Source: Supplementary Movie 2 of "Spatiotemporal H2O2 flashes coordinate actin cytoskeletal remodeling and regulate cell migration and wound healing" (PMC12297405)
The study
The authors work on DUOX2, a membrane NADPH oxidase that makes hydrogen peroxide. They express tagged forms in a human lung epithelial line, NCI-H661, which lacks its own NADPH oxidases, and ask where the enzyme sits in living cells and what it does in cell protrusions, migration and wound closure.

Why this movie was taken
It belongs to the part on tunneling nanotubes (TNTs), thin membranous channels between cells. H661 cells expressing the partner protein DUOXA2 were transfected with DUOX2 fused to the fluorescent protein UnaG and serum starved for 24 h, which favours TNTs. The legend describes a TNT between two such cells. The single grey-scale channel shows UnaG-DUOX2: brightness reports the tagged protein, not hydrogen peroxide, and there is no separate marker for actin, membrane or nuclei. Live confocal imaging, 60X oil objective, about 20 s per image. The movie moves to higher digital zooms, so magnification changes. A clock is printed in at least some frames (the last reads 29 min 24 s). Scale bar 10 µm according to the movie legend.

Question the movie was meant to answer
Where is UnaG-DUOX2 in and around the thin connection between cells, and does its distribution change over time?

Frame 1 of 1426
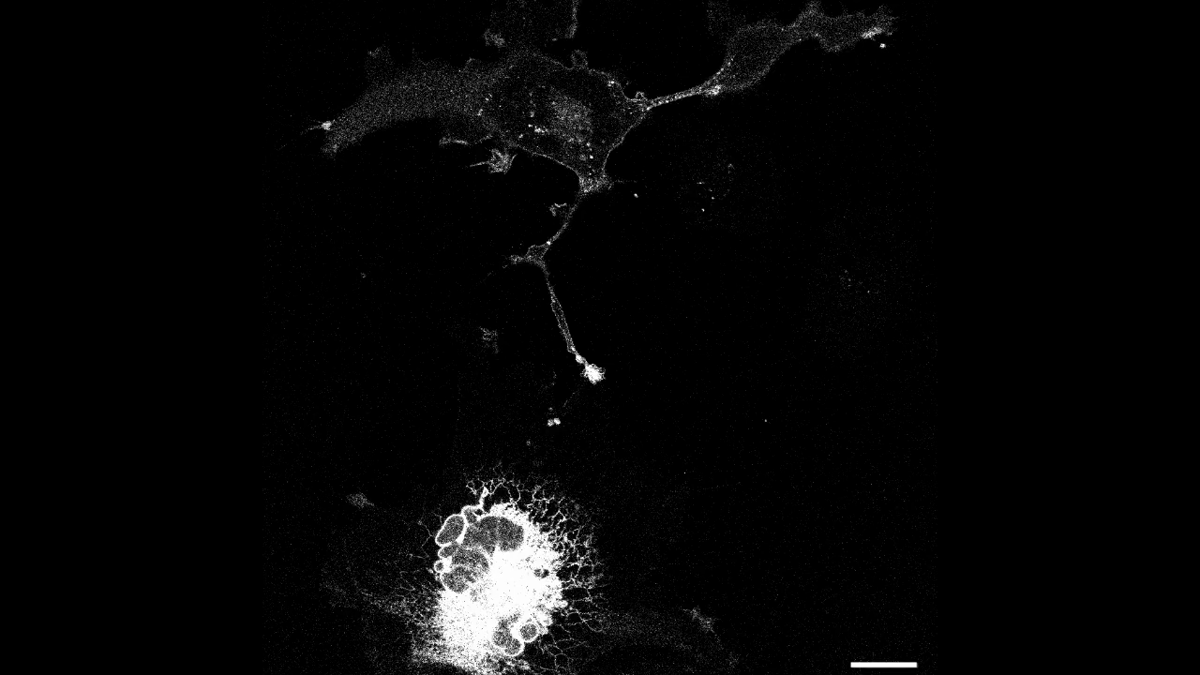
DUOX2 is a multipass membrane oxidase that is made in the ER and needs its partner DUOXA2 to leave for the Golgi and plasma membrane (PMC11555622), where it releases hydrogen peroxide on the outer side. These H661 cells lack NADPH oxidases of their own, so UnaG-DUOX2 shows where the introduced enzyme goes, though not whether it is active. Serum starvation favours tunneling nanotubes, which in other cells are actin-based membrane bridges that can carry vesicles and membrane proteins. The movie asks whether DUOX2 occupies such a bridge and moves there.

The two cells hold the enzyme differently. The upper cell expresses little, but much of it has reached the surface: UnaG-DUOX2 traces the cell edge and both margins of its long processes, with scattered puncta that are probably transport or endocytic vesicles. The process extending toward the lower cell ends in a frayed, DUOX2-rich tip. The lower cell is loaded with enzyme: its centre saturates the display and its margin opens into a network typical of ER, suggesting that synthesis outpaces export. Its rimmed, dimmer compartments could be nuclear lobes or swollen ER; without a nuclear marker I cannot tell.

The space between them is not empty. A very faint DUOX2-bearing sheet, probably the lower cell's lamella, spreads from the ER network up to the process tip, and a pair of bright puncta lies on it. A faint thread runs from the tip toward the pair. The process has therefore probably reached its neighbour's edge, but an open nanotube is not demonstrated.

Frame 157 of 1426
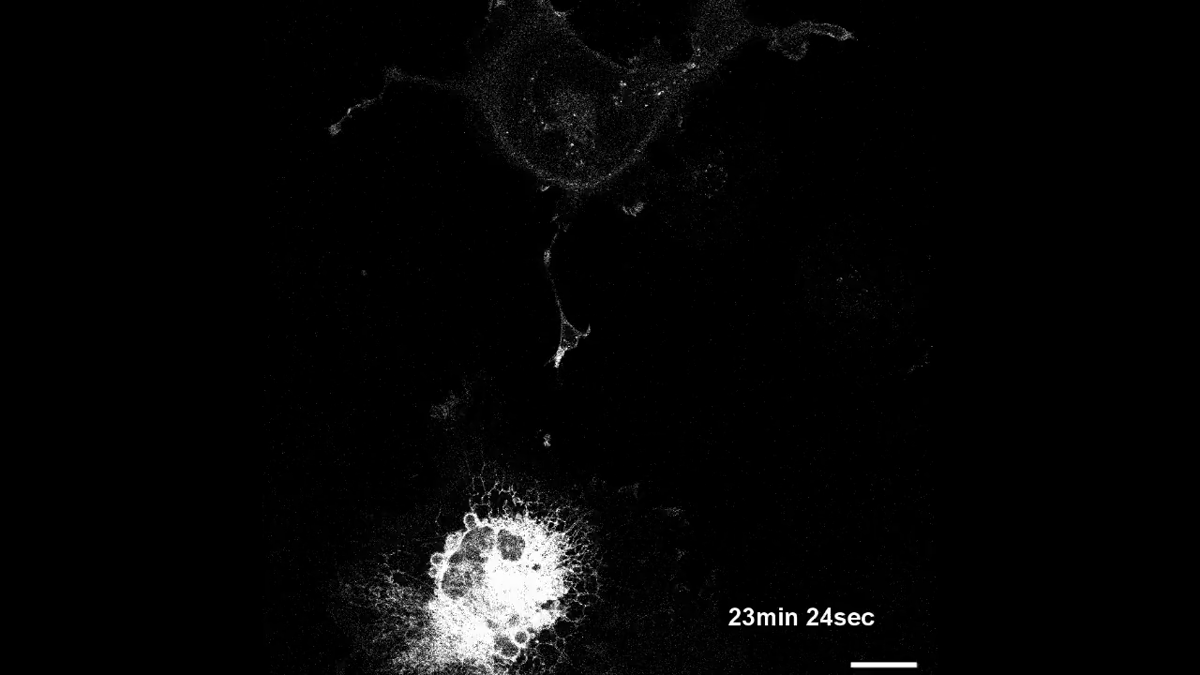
The process makes contact with the lower cell's edge, works along it for about a quarter of an hour, then lets go. Its tip changes from a tuft to a side fan, which at about 5.5 min runs together with a DUOX2-rich patch on the margin of the lower cell's faint lamella. The patch moved independently before this, so two protrusions probably meet, as ruffling fronts do. The tip then turns toward the paired puncta, comes up beside them by about 8 min and stays close until about 19 min, before drawing back and forking. UnaG-DUOX2 stays on the tip throughout, but with one label adhesion or overlap looks the same as fusion.

The puncta swing sideways in place until about 20 min, then begin to move toward the lower cell, while the part of the lamella beneath the tip recedes. They were present before the contact, so they are not cargo delivered by it.

Meanwhile the upper cell's broad lateral extension narrows to a thin strand and its body rounds up, probably as weak adhesions yield to cortical tension. In the lower cell the ER-like network rearranges but persists. Its rimmed compartments change shape and a large dim one appears to divide, which favours dilated ER over nuclear lobes for at least the smaller ones, though focal drift could contribute. The upper cell's general fading may be bleaching or defocus rather than enzyme loss.

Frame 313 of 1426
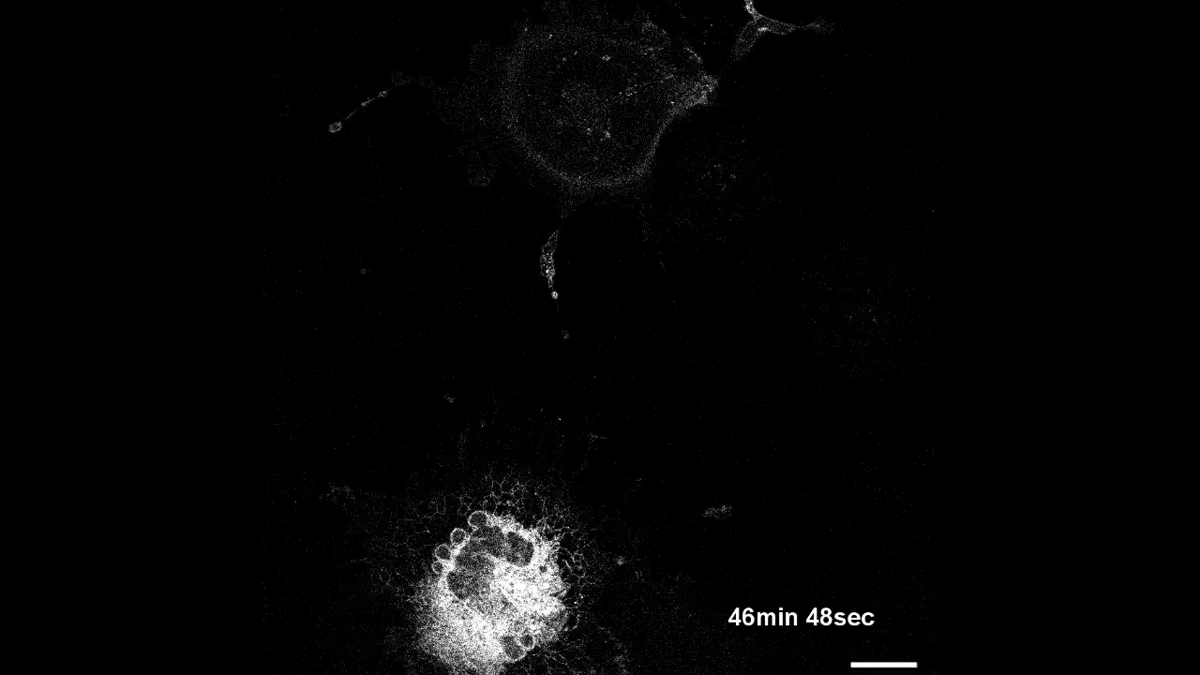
The upper cell is withdrawing its facing process, so these cells move apart. UnaG-DUOX2 stays on the process as its fan collapses into a slender tip by about 28 min, then a beaded strand, and finally a short swelling with a terminal bead. Beading and shortening by about 10 µm, using this view's scale bar, suggest lost actin support or released adhesions. The lateral extension also thins, leaving a blunt, frayed edge; a faint link may remain.

The lower cell's faint lamella keeps moving: lobes with ruffled, DUOX2-rich margins push out on one side and then the other, one coming close to the process tip at about 31-33 min, without a lasting contact. The paired puncta travel about 5 µm across this lamella between 23 and 35 min and reach the rim of the ER network, where they fade and can no longer be followed. That slow, steady inward pace, while lamella lobes still advance, fits retrograde flow carrying bodies attached to the surface; uptake is unproven.

In the lower cell, small rimmed compartments enlarge along one edge, probably ER dilated by enzyme overload. The large dim areas separate and rejoin, so the earlier "division" is better read as nuclear lobes or connected cavities crossing the focal plane. Overall dimming may be bleaching or defocus.

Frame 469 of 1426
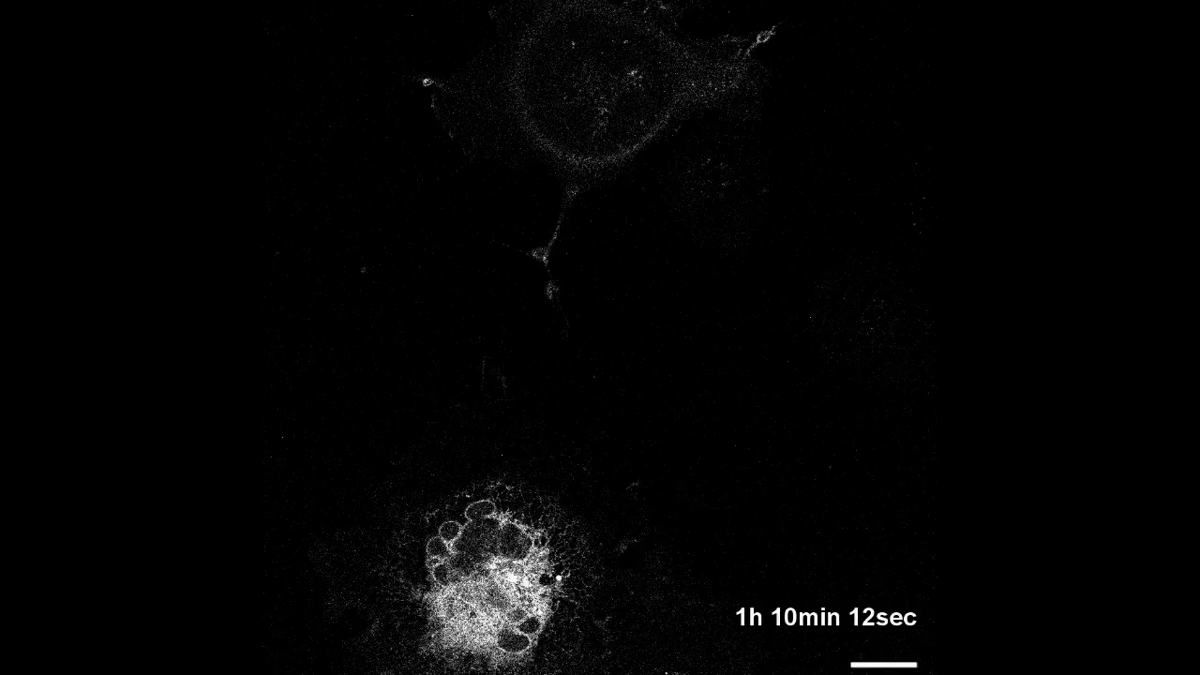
The upper cell stops withdrawing and sends its facing process out again, so the earlier collapse was one phase of a retract-and-probe cycle. UnaG-DUOX2 fills a short bulb until about 58 minutes, opens into a small fan by 1 h 6 min, then marks a slender, branched process almost twice as long. Renewed actin assembly at the tip is likely, and the cell seems to protrude more generally: by 1 h 7-9 min thin sheets with DUOX2-rich, ruffled margins spread on both sides of its body. Meanwhile the tip of the opposite lateral process recoils, moving about 8 µm between 1 h 3 and 1 h 6 min by this view's scale bar after staying nearly still, as if an adhesion let go under tension. The far extension is still joined by a continuous strand, confirming the link I doubted. The lower cell also pushes a faint lamella lobe toward its neighbour, but a gap of roughly 10 µm separates it from the process.

In the lower cell, rimmed compartments keep swelling, the uppermost stretching to about 4–5 µm, consistent with dilating ER. A bright punctum beside a dark vacuole emerges by 1 h 6 min, perhaps a degradative or aggregate body. The dimmer network may reflect bleaching or defocus.

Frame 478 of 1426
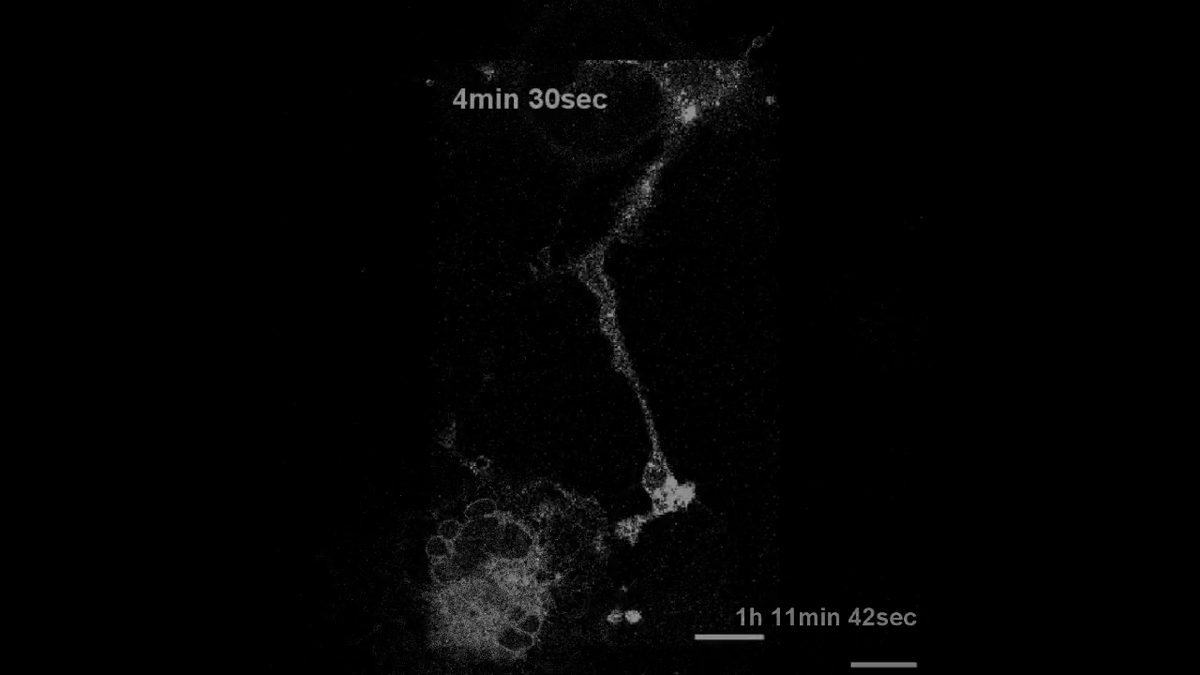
The long, DUOX2-rich process that seems to span the gap is the same facing process seen at about 4 min, now replayed at about twice the magnification. The replay dissolves over the end of the overview with its own clock (3 min 36 s to 4 min 30 s), so the two images are more than an hour apart and the overview's fading here says nothing about enzyme loss. In the overview the facing process barely changes over the last 90 s, and no bridge has formed.

In the replay, UnaG-DUOX2 occupies the whole length of the process, from a thick, granular base to a thinner distal stretch, and concentrates in a terminal swelling beside a rimmed, dim-centred bulge. Over about a minute, a mid-process bulge flattens and the swelling's side arm gathers into a knob close to the lacy margin of the lower cell's lamella. This suggests ongoing membrane and actin remodelling just before the two edges meet. The base is micrometres wide, broader than classic nanotubes, and a dark gap to the margin remains.

This view's scale bar makes the process nearly 60 µm long, about twice what the overview's bar gives. By this bar, distances in the overview would double, so sizes should not be compared between zooms.

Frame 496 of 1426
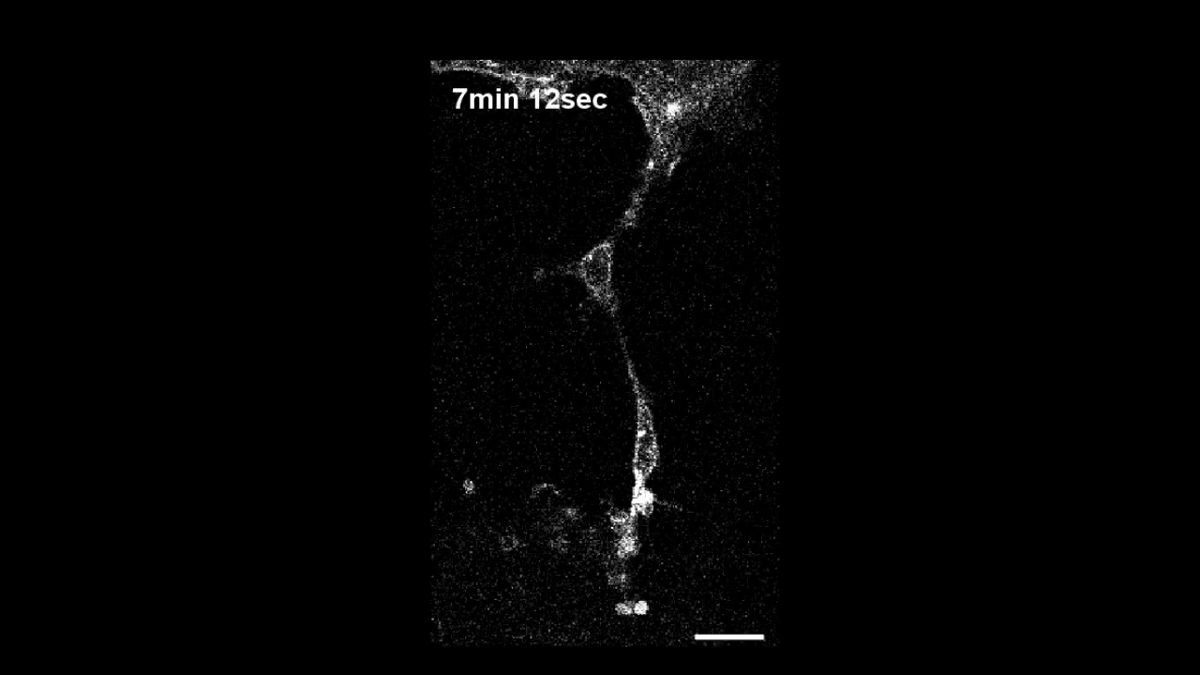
The process meets the lower cell's edge while redistributing its own membrane and contents, without changing much in length. UnaG-DUOX2 outlines a new hollow swelling just below the side branch by 5 min 24 s, which is drawn up into the branch point by 7 min 12 s. The distal swelling, meanwhile, stretches from about 5 to 10 µm as its upper end moves back toward the cell and the thread between them thins. Dim centres within DUOX2-rich rims suggest surface membrane around a cytoplasm-filled bulge, though vacuoles remain possible. Such bulges in other nanotubes can carry cargo, but none is identifiable here.

The terminal arm first spreads sideways and, at 5 min 24 s to 5 min 42 s, runs together with the lacy membrane sheet beside it. That sheet lies on the margin of the lower cell's faint lamella and moved independently earlier, so this is probably contact between two cells, although adhesion, overlap and fusion would look alike. By 6 min 36 s the sheet has broken into rings and patches, by retraction, fragmentation or defocus, and the lateral link has loosened. The arm then turns and extends toward a stationary pair of puncta that also lies on the lamella, probably through local actin assembly and loss of the lateral hold. Contact with the pair is unproven.

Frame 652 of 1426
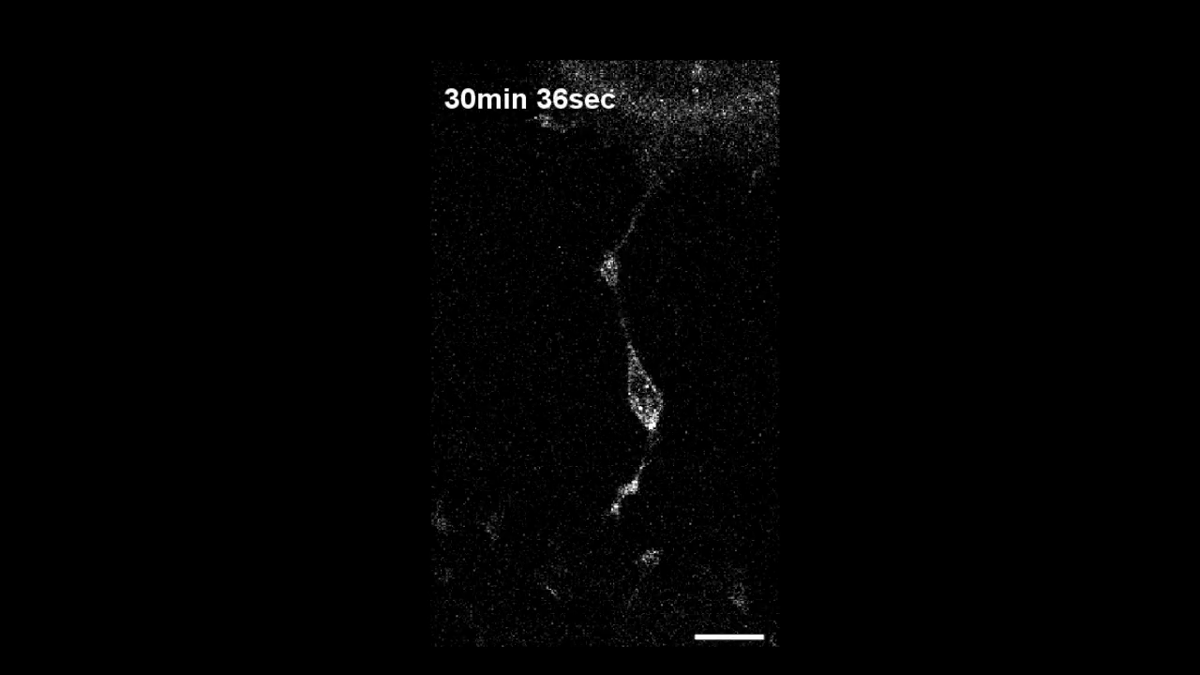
The process probes its target, holds briefly, loses it and retracts, slimming into a thread with bulges. Short DUOX2-positive spikes sprout from its tip by 11 min, and from about 16 to 19 min the tip or a fine strand from it comes up to the paired puncta on the lower cell's lamella. By 22 min 48 s the tip has pulled back about 10-12 µm, probably because adhesion or actin support failed, so no lasting bridge formed. The puncta move the other way, toward the lower cell, and pass out of this field at about 23 min, so the two sides of the contact part.

UnaG-DUOX2 stays along the process throughout. Two bulges give way to a single one about 6 µm wide as the process shortens, suggesting that slack membrane and cytoplasm pool together. This bulge then moves about 5 µm back toward the cell between 26 and 30 min, while a beaded tip extends again on a thin thread. Its changing shape favours a cytoplasm-filled bulge over a vacuole. Bright grains inside could be DUOX2-bearing vesicles, but at one image every 18 s their transport is not resolved.

The side branch is lost and the base thins, making the process more nanotube-like than I judged earlier, though the cell body is also leaving focus.

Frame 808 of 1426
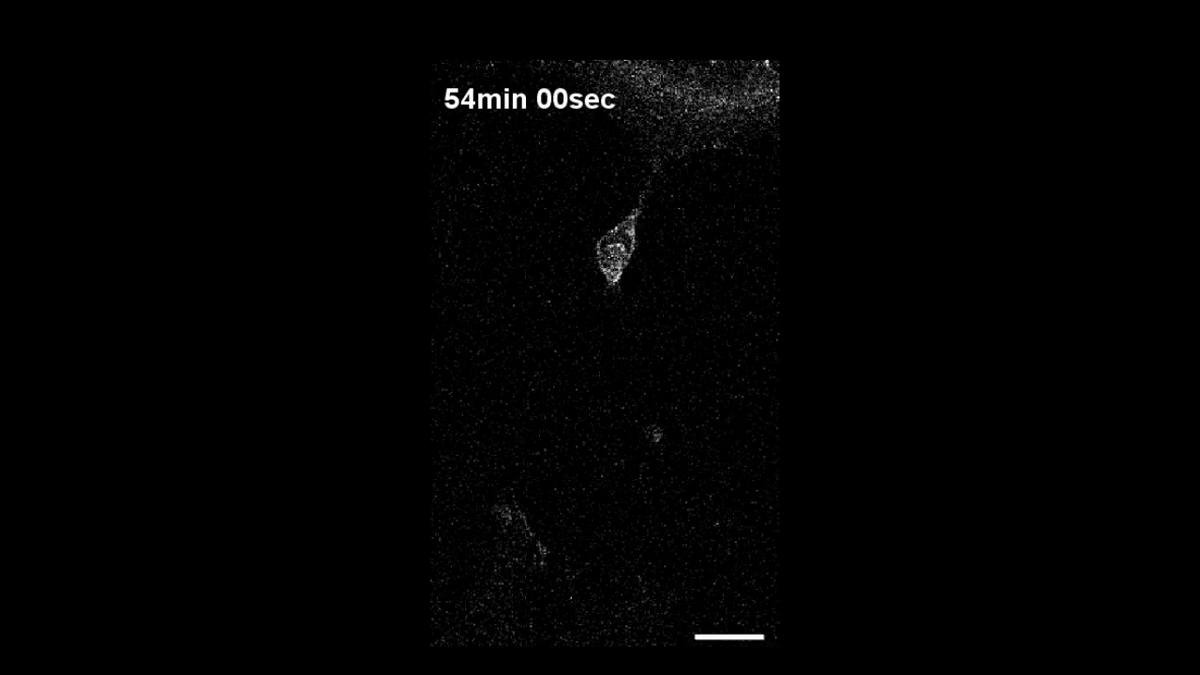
The process is pulling back toward its cell, so the chance of a bridge recedes. It shortens from about 50 to 20 µm in 23 min, probably as tip adhesions fail and actin turnover outruns assembly. UnaG-DUOX2 stays on the membrane as it is recovered. Between 38 and 42 min the large bulge shifts about 12 µm toward the cell while the tip bead hardly moves, leaving a stretched, beaded strand. The bulge has therefore travelled along the process, or emptied into the upper knob, rather than merely being dragged by the retreating end. The knob is then no longer separate, so the two have probably merged.

The strand lets go at about 46 min. An inner bead has already merged with the bulge when the tip bead, still since about 38 min, shoots back roughly 15 µm in little more than a minute and joins the bulge by about 47 min. So fast a recoil fits a strand held under tension whose distal anchor failed. A fainter DUOX2-positive patch, which lay just beyond the bead from about 37 min, stays behind and is then almost stationary, so it is probably a tip fragment left on the substrate; I see no uptake by another cell. The remaining bulge, about 10 µm long, has a DUOX2-rich rim and a bright inner loop, suggesting folded membrane or an internal compartment.

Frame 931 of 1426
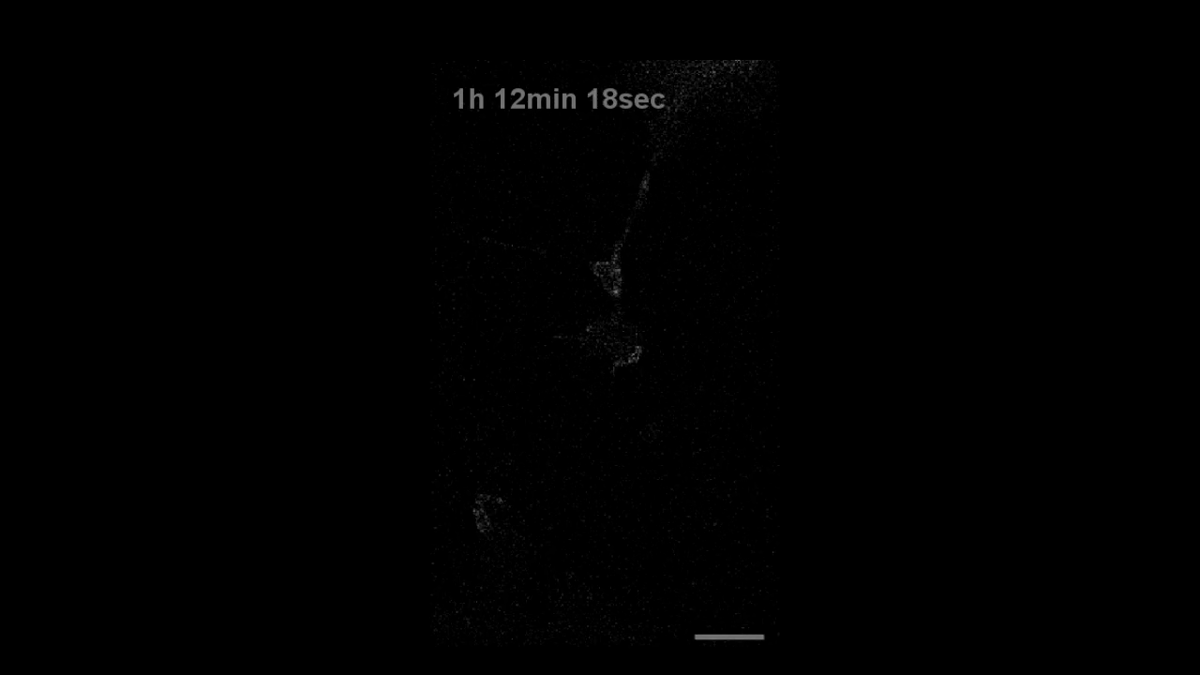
The process reverses again, turning its reserve of membrane and contents into a new exploratory tip. Between 54 min and 1 h the DUOX2-rimmed bulge stretches into a granular tube, then separates into a patch near the cell and a compact tip knob, so much of its content probably flows back. By 1 h 6 min the tip opens into a fan about 15 µm wide, probably an actin-driven lamella, with UnaG-DUOX2 brightest in a band at its margin. That band lies on the other side by 1 h 9 min, suggesting ruffling or folding, while a beaded thread extends ahead. By 1 h 12 min the fan has condensed to a knob with a long, fine side strand, probably a retraction fibre, and a second fan lies about 10 µm beyond it, still well short of any bridge. The patch left behind when the strand recoiled remains in place, so it is anchored outside the moving process. The final dimming is a video fade.

A distant DUOX2-positive edge withdraws about 10 µm by 1 h, and a patch later appears near its old position. This is the margin of the lower cell's faint lamella, which goes on advancing and receding independently of the process.

